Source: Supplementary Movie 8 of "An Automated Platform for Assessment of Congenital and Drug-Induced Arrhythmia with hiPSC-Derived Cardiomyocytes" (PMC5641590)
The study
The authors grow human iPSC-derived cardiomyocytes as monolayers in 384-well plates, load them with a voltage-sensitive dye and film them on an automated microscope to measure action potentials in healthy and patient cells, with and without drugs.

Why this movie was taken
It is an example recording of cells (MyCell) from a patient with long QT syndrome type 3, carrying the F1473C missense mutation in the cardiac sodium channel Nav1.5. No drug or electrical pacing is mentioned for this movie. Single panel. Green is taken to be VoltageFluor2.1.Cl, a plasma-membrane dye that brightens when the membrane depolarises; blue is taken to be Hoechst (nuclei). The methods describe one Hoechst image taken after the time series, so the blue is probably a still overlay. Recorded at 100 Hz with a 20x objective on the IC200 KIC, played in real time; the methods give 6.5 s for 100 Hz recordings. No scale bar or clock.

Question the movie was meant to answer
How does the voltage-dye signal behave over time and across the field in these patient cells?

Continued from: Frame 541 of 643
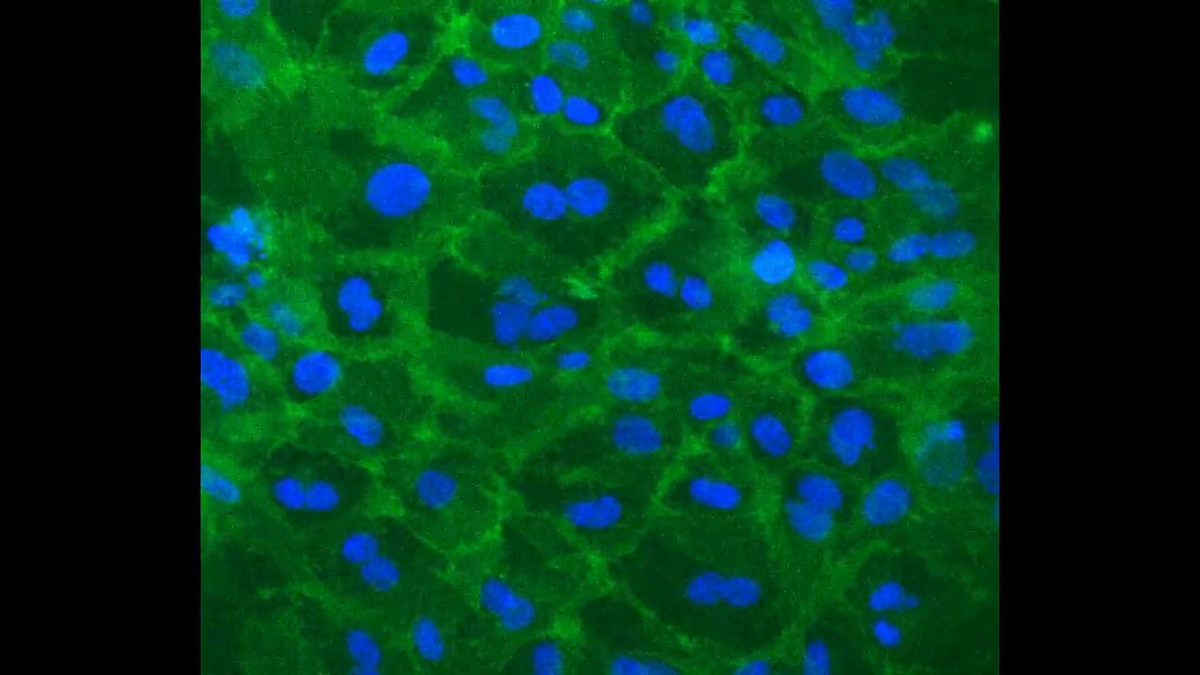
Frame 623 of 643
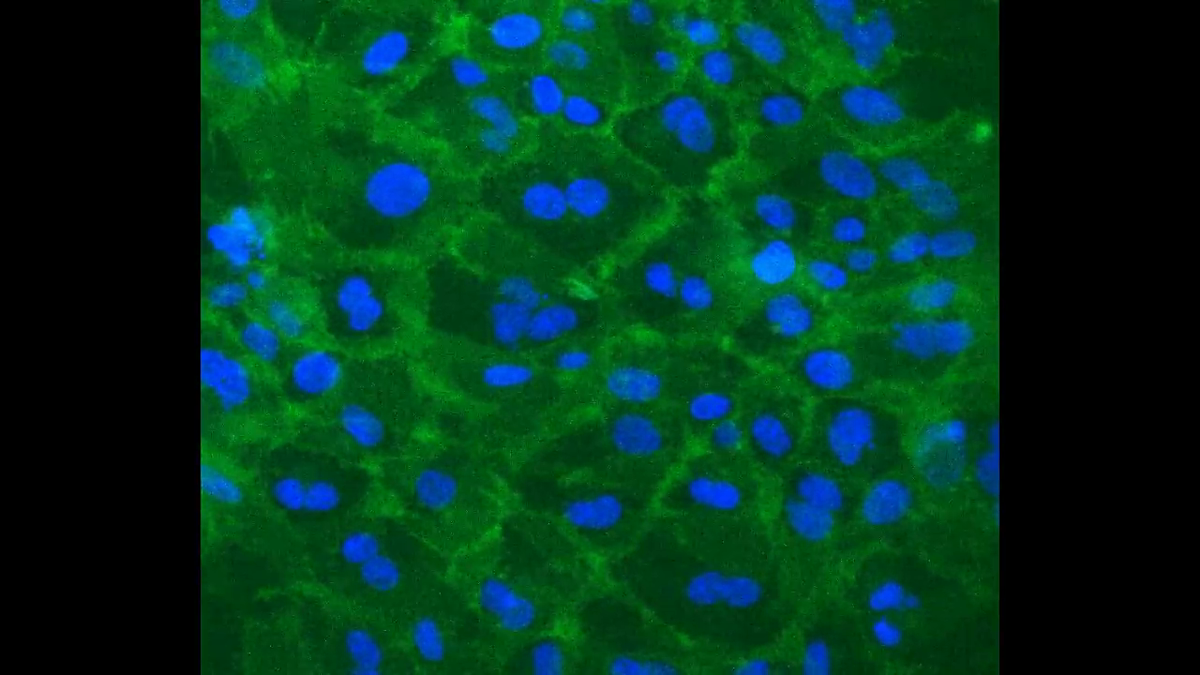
The sheet completes its third repolarisation and settles into diastole. VoltageFluor loses its last quarter early in these 0.82 s, then changes by no more than flicker. The cells are 90 percent repolarised about 0.68 s after the upstroke and level off by about 0.75 to 0.8 s, so all three beats match closely. Borders slide the rest of the way home and stay there. No cell rebrightens during the fade or flashes alone afterward, so no early or delayed afterdepolarisation is visible.

The cells therefore spend about a third of each 2.0 to 2.1 s cycle depolarised. Scaling by the cube root of cycle length, a correction borrowed from the ECG, brings 0.68 s down to about 0.54 s. In two healthy-donor recordings from the same study, 90 percent repolarisation takes about 0.53 and 0.62 s at cycles of about 1.5 and 1.6 s, or about 0.46 and 0.52 s after the same scaling. Slow beating thus explains much of the extra length, leaving only a modest excess that late sodium current through F1473C, weaker hERG or simple well-to-well variation could supply. Shortening by a late-sodium blocker such as mexiletine, compared with a rate-matched control, would help separate them. At this rhythm, the next upstroke would fall after the recording ends.

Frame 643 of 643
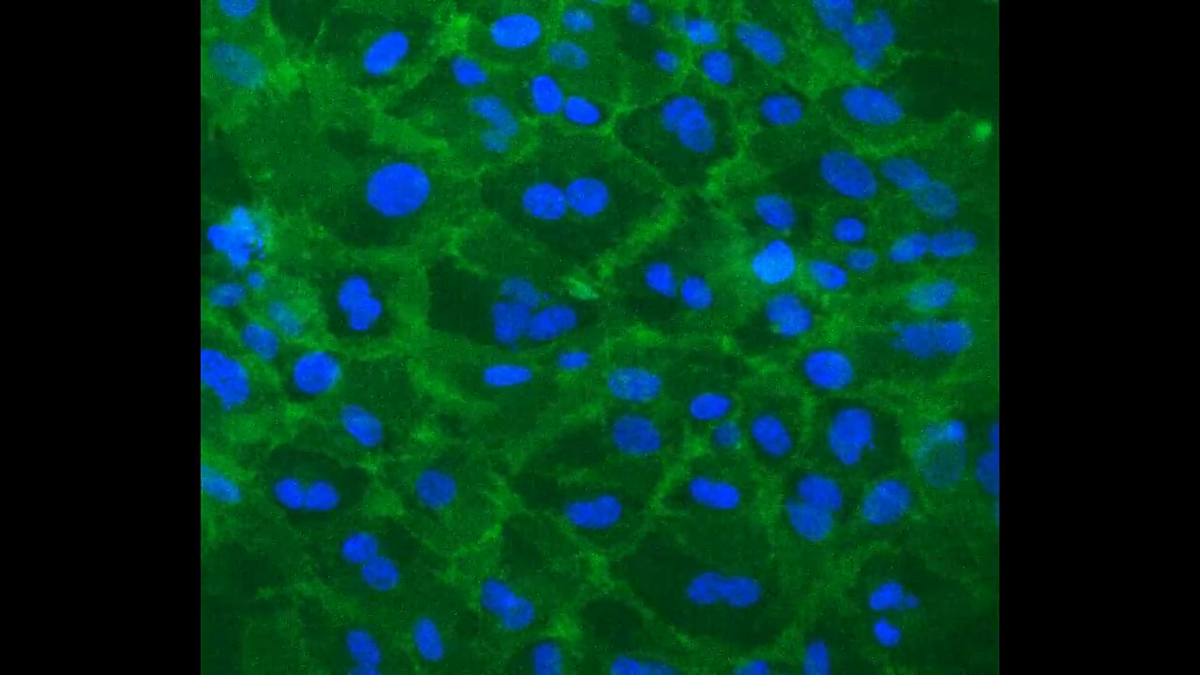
The sheet stays in diastole to the end of the recording. Over these last 0.2 s VoltageFluor changes by no more than flicker along borders and over cell bodies, with no upstroke and no cell brightening alone. The third upstroke was about 1.65 s ago, so at the established rhythm the next would be some 0.4 s away, and the quiet is expected.

Across the movie, the cells fired three times at near 30 beats per minute, each time within the 10 to 20 ms that sampling allows. Each time they contracted about 0.2 s later, held a gently sloping plateau for about half a second, then repolarised quickly and together, reaching 90 percent at about 0.68 s. LQT3 patients are generally most vulnerable at slow rates, so the absence of visible afterdepolarisations here is informative, but three beats cannot exclude rare ones. The long, repeatable plateau fits late sodium current through F1473C, probably acting with slow beating. Healthy recordings from the same study beat faster and repolarise somewhat sooner, but rate accounts for much of that gap, so this movie alone cannot apportion the causes.

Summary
This confluent sheet of patient-derived cardiomyocytes works as an electrically and mechanically coupled tissue, in which gap junctions probably share current between cells. VoltageFluor reports three apparently spontaneous action potentials, with upstrokes at about 0.66, 2.76 and 4.78 s, or roughly 29 to 30 beats per minute. Each time, cells across the field depolarised within 10 to 20 ms, as expected if Nav1.5 opens regeneratively, with calcium current perhaps completing the rise. The signal peaked at about 18 percent above rest, stayed near its peak for about 0.1 s and declined gently through a plateau of about half a second. It then fell nearly four times faster. The cells were half repolarised at about 0.55 to 0.57 s and 90 percent repolarised at 0.68 s in all three beats. The plateau probably reflects L-type calcium current waning against hERG, with late sodium current through F1473C able to prolong it; the fast fall fits hERG recovering from inactivation as L-type channels close. Borders moved inward after every upstroke, farthest at about 0.15 to 0.3 s, and returned as the cells repolarised, so each beat also produced a contraction. The sheet then rested, nearly flat, for about 1.2 to 1.3 s before the second and third beats, and was resting again when recording ended at 6.4 s. No early or delayed afterdepolarisation was visible.

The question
The movie answers this clearly for timing and field-wide behaviour, but only partly for voltage and conduction. The dye signal alternates between a flat diastole and an abrupt rise, followed by a sloping plateau and a fast, smooth fall. Upstrokes appear at frames 65–67, 275–277 and 477–479; fast repolarisation at about 119–139, 329–349 and 533–551; and rest at about 145–275, 355–477 and 560–643. Cells brighten and dim together, without a lagging patch. A spread of a few milliseconds crosses the field in each upstroke, but it cannot be separated from camera readout, so conduction direction stays unknown. Uncalibrated brightness gives no absolute voltage. Two healthy-donor recordings from the same study reach 90 percent repolarisation at about 0.53 and 0.62 s, beating every 1.5 to 1.6 s. After cube-root scaling for rate, the patient cells, at about 0.54 s, exceed them (about 0.46 and 0.52 s) only modestly. One field per line, without rate matching, cannot assign that excess to F1473C.

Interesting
First, the sheet hardly drifts before it fires. Its diastolic signal creeps by only about 1 to 2 percent of a beat, whereas the healthy recordings climb by roughly a tenth or more. The patient cells here may be followers of a pacemaker elsewhere in the well, or may have little pacemaker current or strong resting potassium current. I am confident of the difference between these recordings, but not that it comes from the mutation. Mapping the whole well, then blocking HCN current, would separate these.

Second, many cells seem to hold paired or lobed nuclei. This could mean that cardiomyocytes divide their nuclei without completing cytokinesis. I am moderately confident for the central pair, less so elsewhere, where neighbours may overlap. Staining for a junctional protein and cardiac troponin, with confocal sections, would count them properly.

Third, an angular cell beside the clustered nuclei is very dim, yet its signal rises by about 11 percent in every beat and falls with its neighbours. Another dim cell, a large binucleate one, behaves alike. It may therefore be a thin or poorly loaded myocyte diluted by background, though a passively coupled non-myocyte, or light scattered from neighbours, remains possible. Confidence is low. Troponin and vimentin staining of the same field would help.

